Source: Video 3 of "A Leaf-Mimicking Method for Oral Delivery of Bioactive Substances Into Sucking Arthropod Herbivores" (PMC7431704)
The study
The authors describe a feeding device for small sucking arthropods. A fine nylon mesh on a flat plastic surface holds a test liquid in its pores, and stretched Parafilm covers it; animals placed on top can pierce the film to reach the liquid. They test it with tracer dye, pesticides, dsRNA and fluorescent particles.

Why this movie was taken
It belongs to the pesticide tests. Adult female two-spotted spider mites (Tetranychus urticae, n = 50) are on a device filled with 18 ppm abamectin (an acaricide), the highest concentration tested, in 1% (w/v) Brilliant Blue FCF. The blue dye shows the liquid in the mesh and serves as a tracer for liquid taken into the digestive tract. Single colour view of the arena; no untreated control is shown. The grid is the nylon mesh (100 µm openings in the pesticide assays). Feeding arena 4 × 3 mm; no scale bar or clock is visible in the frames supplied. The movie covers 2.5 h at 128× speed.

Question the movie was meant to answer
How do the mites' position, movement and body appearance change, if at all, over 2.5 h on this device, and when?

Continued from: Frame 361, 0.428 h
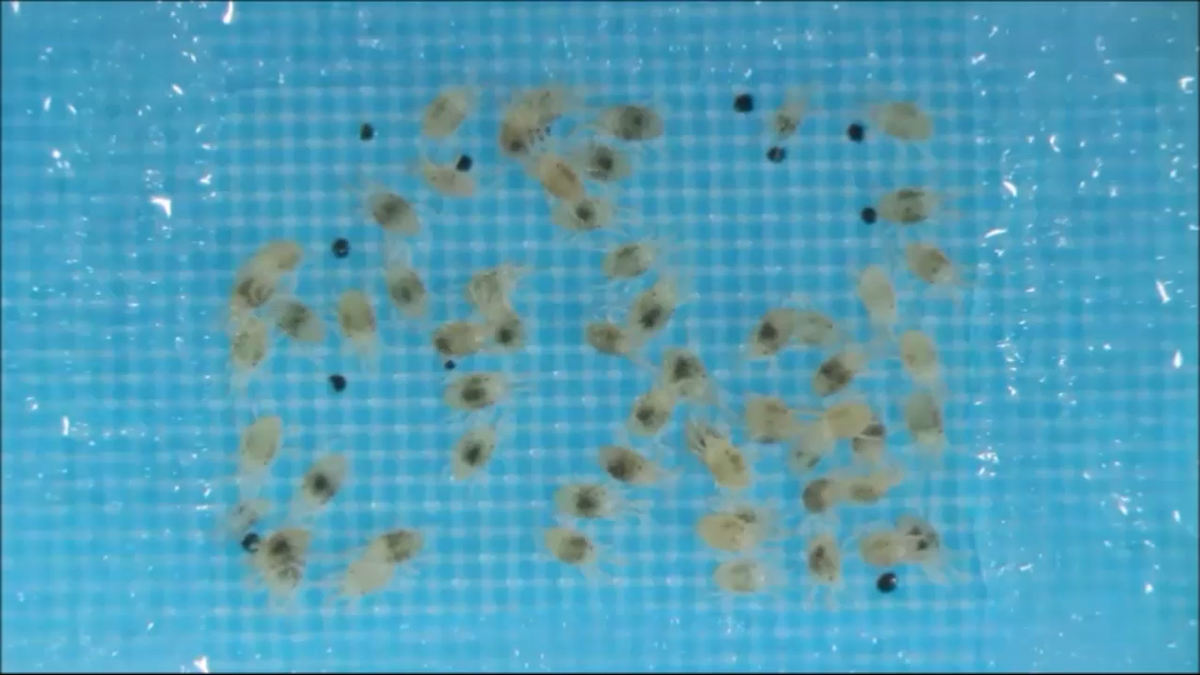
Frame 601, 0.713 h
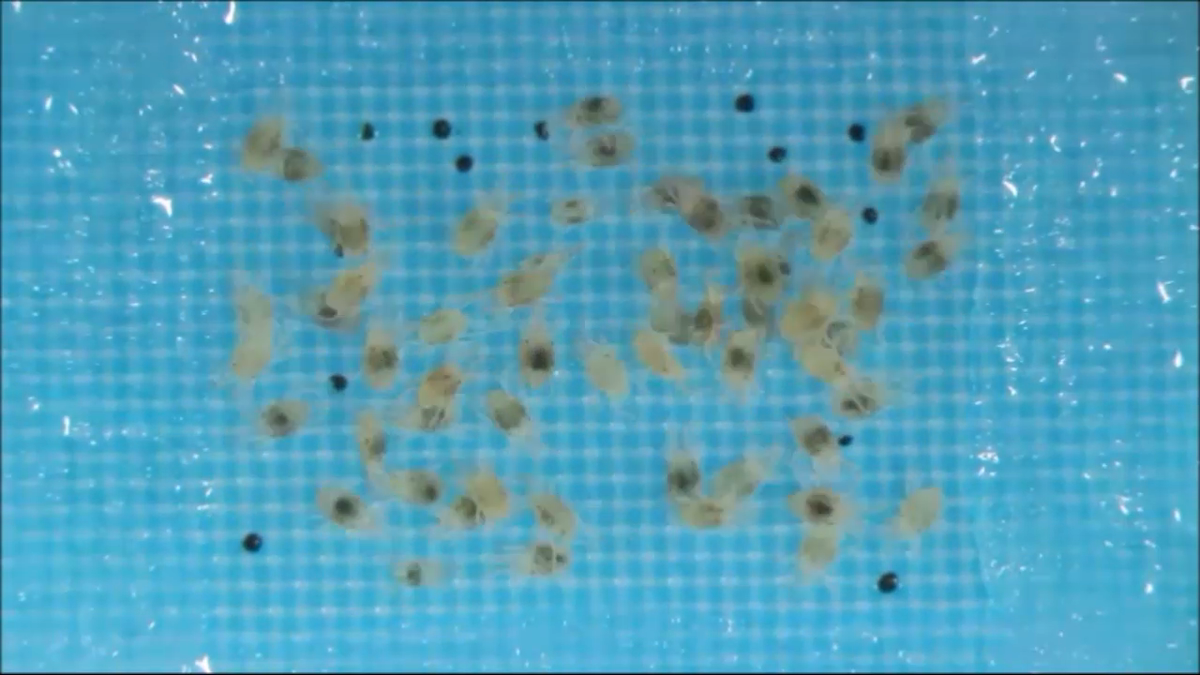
The females remain mobile at nearly 43 minutes, so abamectin has still not caused visible group-wide paralysis. They repeatedly rearrange across the arena: a lower band at 0.475 h gives way to a right-of-centre heap, and by 0.665 h much of the centre is empty, with mites at both sides, before they reoccupy it by 0.713 h. Movement between successive views stays about as strong as in the first half hour, so the group has not begun to slow. Exposure may still be small, or swallowed abamectin may need time to cross the gut and reach GluCls in nerve and muscle.

The small mite near the upper pellets is still there at 0.475 h but gone by 0.523 h, so that stop was also reversible. The same thirteen fixed pellets remain and none is added, so visible gut emptying has stopped although walking goes on. A loose pellet, probably the earlier one, ends up right of centre. Bodies show no convincing tracer filling.

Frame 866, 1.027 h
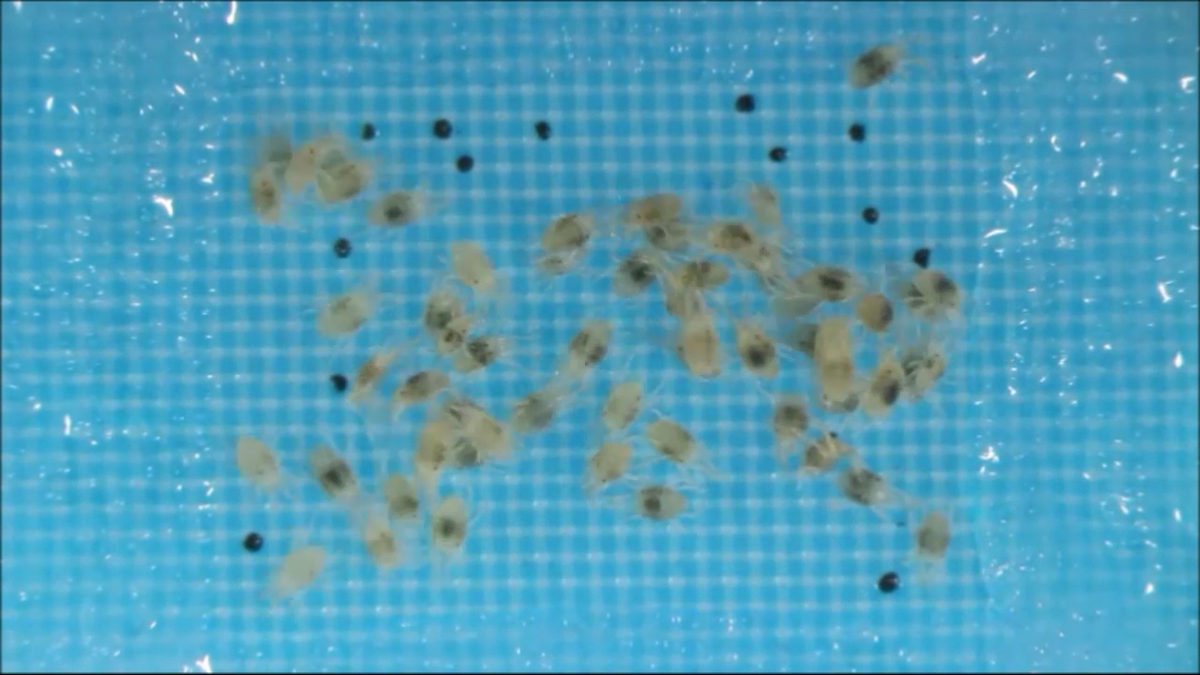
The colony is beginning to shift from nearly constant walking to longer stays. Mites still rearrange widely through 0.817 h, but movement then falls, and by 1.027 h it is about half that at 0.71 h. A dark-gutted female left of centre holds from about 0.83 h, and another near the upper right corner stops beyond the pellets at about 0.93 h. A small mite right of centre holds from about 0.74 h to nearly 1.0 h, and several neighbours keep nearly the same places for 3–6 minutes. Legs also look sharper, which fits slower stepping.

Two causes remain open: females may be settling to rest or feed, or abamectin acting on GluCls may be starting to weaken movement. In the study's dye-only movie stays also lengthen with time, so longer stays alone do not show poisoning. Others still walk: one crosses the right mesh edge at about 0.96 h, wanders on the plain film and is back on the mesh by about 1.01 h, so paralysis is not general.

No new pellet appears. Bodies show no convincing tracer filling.

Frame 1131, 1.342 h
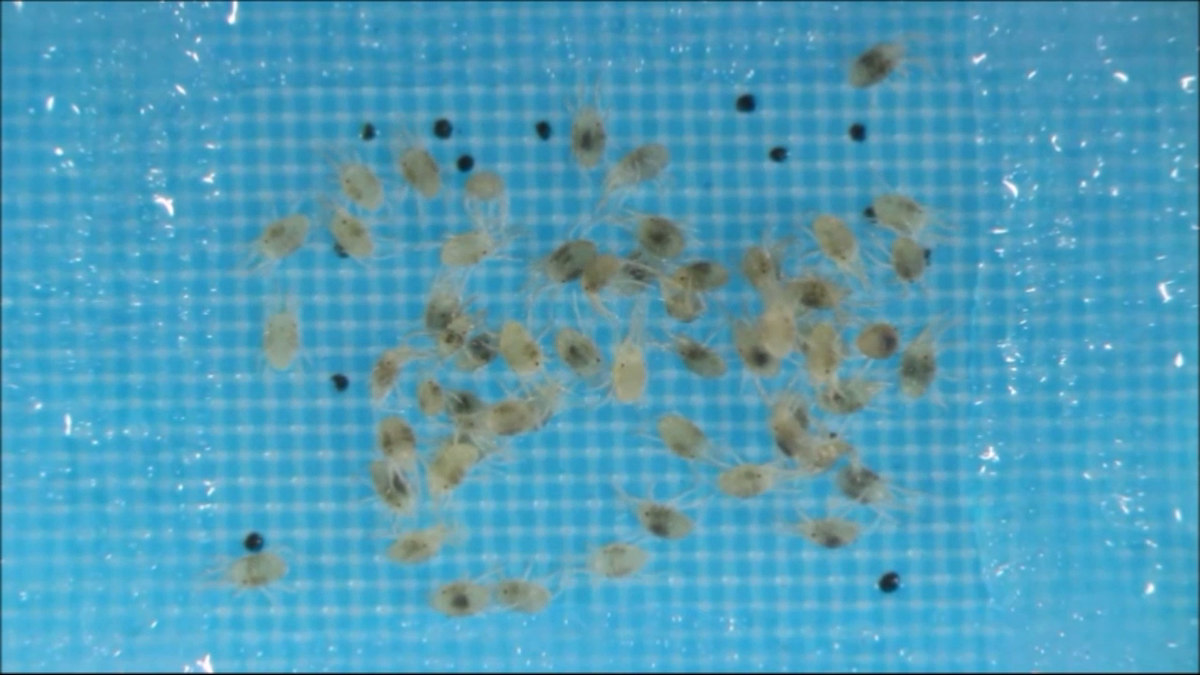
The colony now moves from intermittent walking to widespread stillness. Females still rearrange until about 1.132 h, especially on the left, but from 1.185 h, and most clearly between 1.238 and 1.342 h, most keep the same places. The dark-gutted female left of centre has now held for about 31 minutes, with several neighbours still beside her since 1.080–1.132 h. Earlier stops mostly ended; few of these do. Spread-out legs are now sharply visible around many bodies, which fits little stepping.

This strengthens the case for abamectin holding GluCls open and silencing nerve and muscle. Dye-only females in the study's companion movie are still walking and changing places at this age, so ordinary settling on the device is a weaker explanation, although that arena was larger and the mites were a different batch. Paralysis is not complete: several mites, many of them pale, still change place along the left and lower sides, and one settles near the centre by 1.342 h. Individuals may differ in dose or sensitivity.

No new fixed pellet appears, and bodies show no convincing tracer filling, so a swallowed dose remains inferred.

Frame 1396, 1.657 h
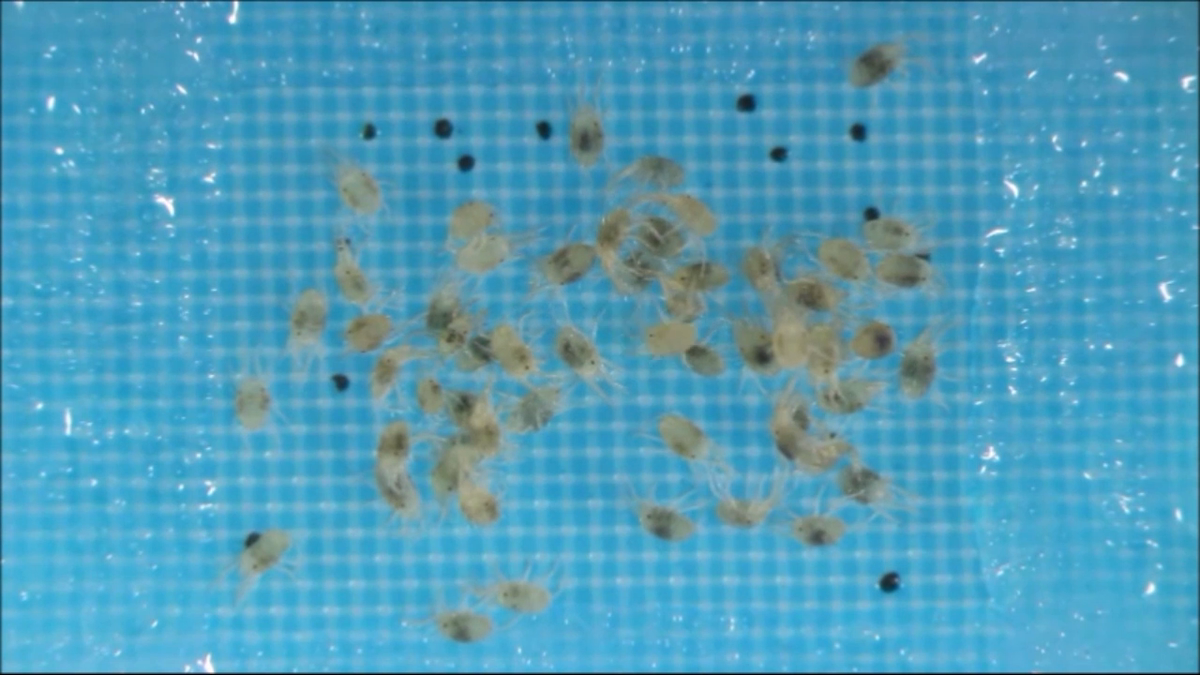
The colony is now mostly still, with walking confined to a minority of mostly pale females. The dark-gutted female left of centre appears to hold her place, now for about 50 minutes, as do neighbours beside her and many mites in the right-hand cluster. Most do not leave even when walkers climb against them, which makes ordinary rest less convincing. Feeding events on leaves average 13 minutes and range to just over half an hour (PMC4961969), so feeding alone is also a poor fit. Abamectin opening GluCls and silencing nerve and muscle fits better; dye-only females were still walking at 1.5 h in the companion movie.

The remaining walkers are stopping in turn. Pale mites in the upper left regroup until about 1.499 h, and most then settle by 1.552 h. The pale female near the centre holds until about 1.59 h but has moved by 1.605 h, so a long stop can still be reversible. Small turns and shifts, as in the lower pair, could be weak steps or nudges from neighbours.

No new fixed pellet is evident. A grey female left of centre was uncovered by a departing neighbour rather than darkening, so visible tracer uptake remains unproven.

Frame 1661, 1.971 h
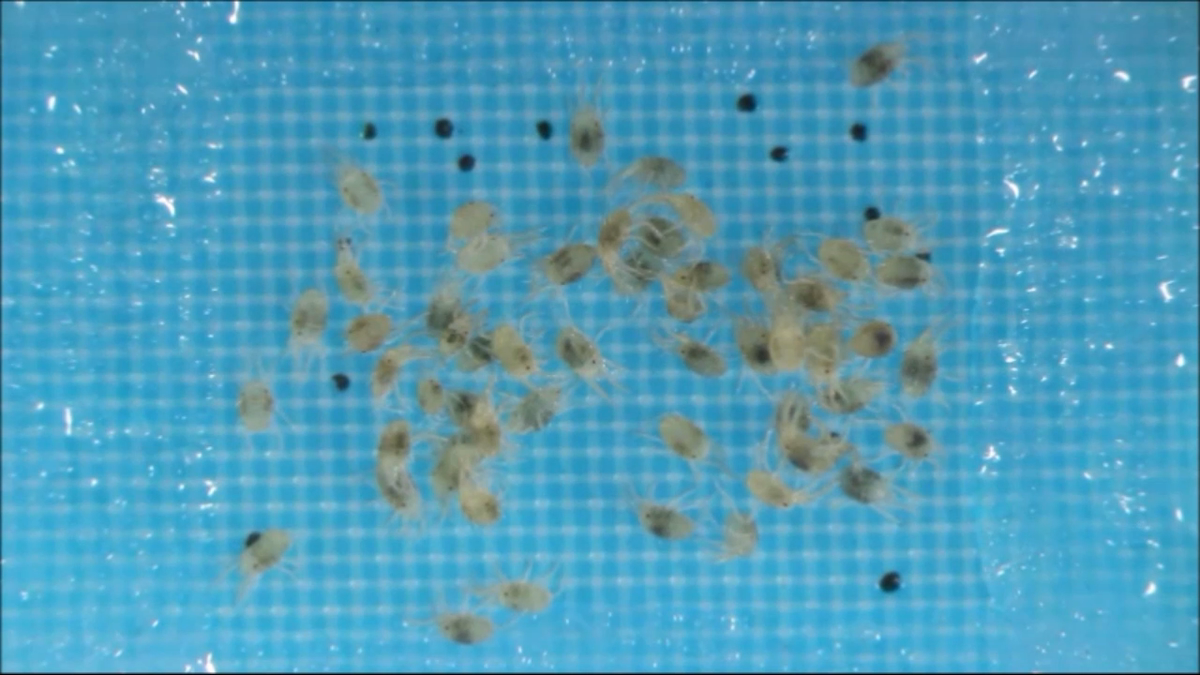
The colony reaches complete visible stillness in this interval, as the last walkers stop. Until about 1.761 h a few females still move on the right. A pale female leaves the dark-gutted neighbour she was covering, a pale one, possibly the same, settles lower down, and a dark-gutted walker comes to rest near the right edge of the group. Another female pivots, then holds her new pose. After that, for over 12 minutes, no female relocates, and successive views show no turn or leg shift either.

The dark-gutted female left of centre has held for about 68 minutes. Walkers stopping one by one until all are still fits abamectin holding GluCls open, with individuals differing in dose or sensitivity. The last walker being dark-gutted shows that late walking is not limited to pale females. Rest or feeding by everyone at once is now a weak explanation, but without a touch test, deep paralysis, death and reversible inactivity cannot be separated.

No new fixed pellet appears, and no body shows convincing tracer filling, so swallowing remains inferred and contact uptake possible.

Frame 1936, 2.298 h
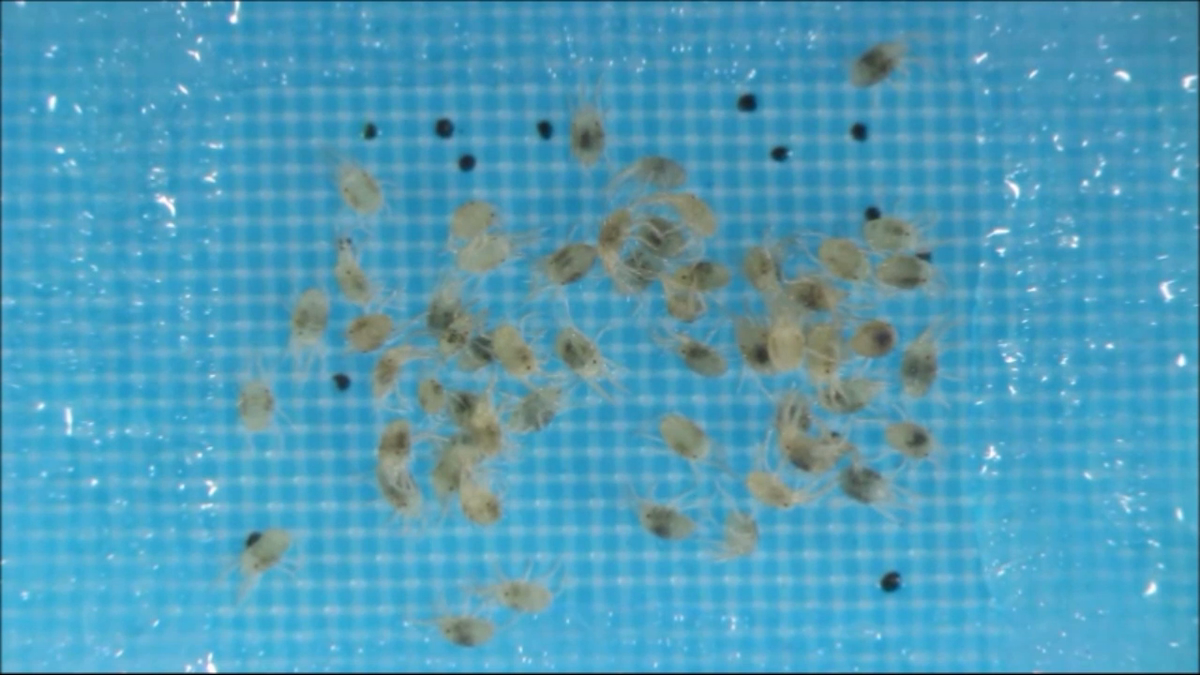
The colony stays immobile for another 20 minutes, with no female relocating and none recovering. Even in the crowded right-hand cluster, overlapping mites keep the same positions and spread-leg poses, without a detectable shift of body or leg. Counting from the last walkers at about 1.761 h, the stillness has lasted roughly 32 minutes, and the dark-gutted female left of centre has held for about 88. Resting or feeding females would be expected to stop and restart at different times, as they did earlier and as dye-only females do throughout the 1.5 h companion movie, so this shared lack of recovery strengthens the case for lasting paralysis, probably from abamectin holding GluCls open in nerve and muscle. A twitch that returns to the same pose between views 17 seconds apart could be missed, and death cannot be told from deep paralysis.

The bodies keep their outline without obvious shrivelling, so severe drying out is not evident. No new pellet appears and gut patches look unchanged, with no convincing tracer filling, so the route of uptake remains unproven.

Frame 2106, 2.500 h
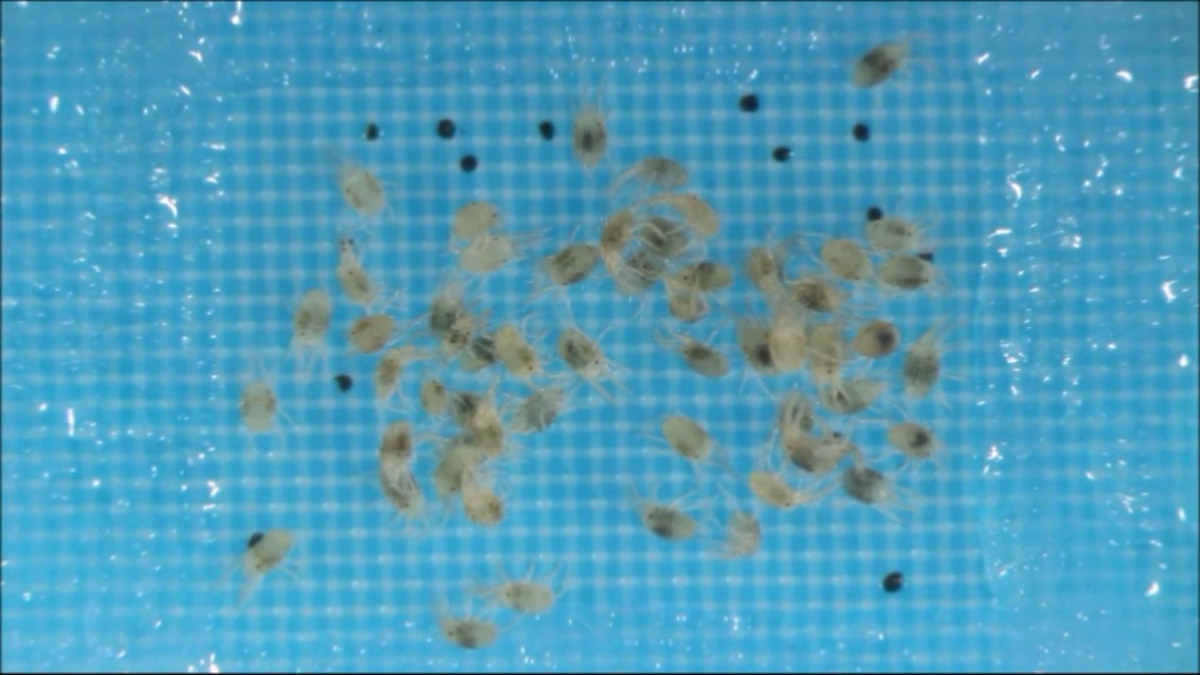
The colony stays immobile to the end of the movie: no female relocates, no pose changes convincingly, and even overlapping mites keep the same leg positions. The tiny shift that mites and pellets share is movement of the whole view. Stillness has now lasted about 44 minutes since the last walkers stopped, with no recovery, and the dark-gutted female left of centre has held for about 100. Walking throughout the first 50 minutes, staggered stopping from roughly 0.9 to 1.8 h, then unbroken stillness fits abamectin reaching GluCls and silencing nerve and muscle at different times in different females, probably as their doses differed. Dye-only females in the companion movie walk to its end at 1.5 h, when most mites here had stopped, which makes abamectin the likely cause, though that arena and batch differed. Death still cannot be told from deep paralysis.

Gut patches and body outlines are unchanged, and no new pellet appears, as expected if gut muscle is also silenced, though an emptied gut would look the same. No female shows clear tracer filling, whereas many dye-only females show tinted guts within about 0.2 h. Swallowing here was therefore probably slight or hidden by dark gut contents, and contact uptake remains possible.

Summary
Spider mites feed by piercing plant cells and sucking their contents into the midgut; here the stylets could reach abamectin and tracer beneath the film. From other work, abamectin acts on glutamate-gated chloride channels (PMC10643420), holding them open and silencing nerve and muscle.

The females left their starting heap by about 0.045 h and walked almost constantly for some 50 minutes, gathering and dispersing without a lasting feeding site. A few held still early: one pale female stayed for over 13 minutes, then left at about 0.30 h. Thirteen fixed dark pellets, probably faeces, were dropped between 0.024 and 0.342 h and none afterwards. Movement began to fall after about 0.7 h and had halved by 1.03 h. Stillness became widespread between 1.185 and 1.342 h, with legs spread and sharply visible, while a mostly pale minority kept walking. The last walker, a dark-gutted female, stopped at about 1.761 h, and no recovery or leg shift was visible through 2.500 h.

This late, staggered and sustained loss of movement fits delayed poisoning with doses or sensitivities differing between females. Stylet insertion, swallowing and channel action were not seen.

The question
The movie answers the question largely for movement and position: females spread and keep exchanging places at 0.178 and 0.374 h, mostly hold their spots by 1.342 h, and remain still from about 1.761 to 2.500 h. Body appearance changes less: outlines persist without obvious shrivelling, legs become distinct as stepping stops, and compact dark gut spots become fewer during the first 0.35 h. Convincing tracer filling never appears. The study's dye-only movie is a partial control: its females still walk at 1.5 h, although their stays lengthen, and many show tinted guts. Abamectin paralysis is therefore the likely explanation, but the arena and batch differed and nobody touched the mites, so route of uptake and death remain unresolved.

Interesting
1. Pellet release ended at 0.342 h, long before walking declined. Compact dark gut spots fell from about 21 to 14 per view between the 0.1–0.2 h and 0.3–0.4 h periods, then stayed nearly level until about 1.3 h, so they were probably lost as faeces rather than spread through a relaxed gut. The timing is secure; why release stopped is not, since the guts may have emptied without new food or gut muscle may have failed early. Examine pellets and dissected guts with and without abamectin.

2. Tracer tints about twenty females by 0.19 h in the dye-only movie, yet none clearly here in 2.5 h. Abamectin may have curbed feeding, so that a very small meal or contact through the film was enough, or dark leaf-filled guts may have hidden tracer. Confidence is moderate, because lighting, magnification and gut contents differ between the movies. Measure tracer and abamectin in individual mites, and include mites whose mouthparts cannot reach the liquid.

3. Pale females made up many of the late walkers, though the last one was dark-gutted. They may have fed less, differed in age or physiological state, or been less sensitive. Confidence is low to moderate, because pale mites were not counted systematically. Track individuals, then measure tracer and abamectin in each, including age-matched fed and starved females.

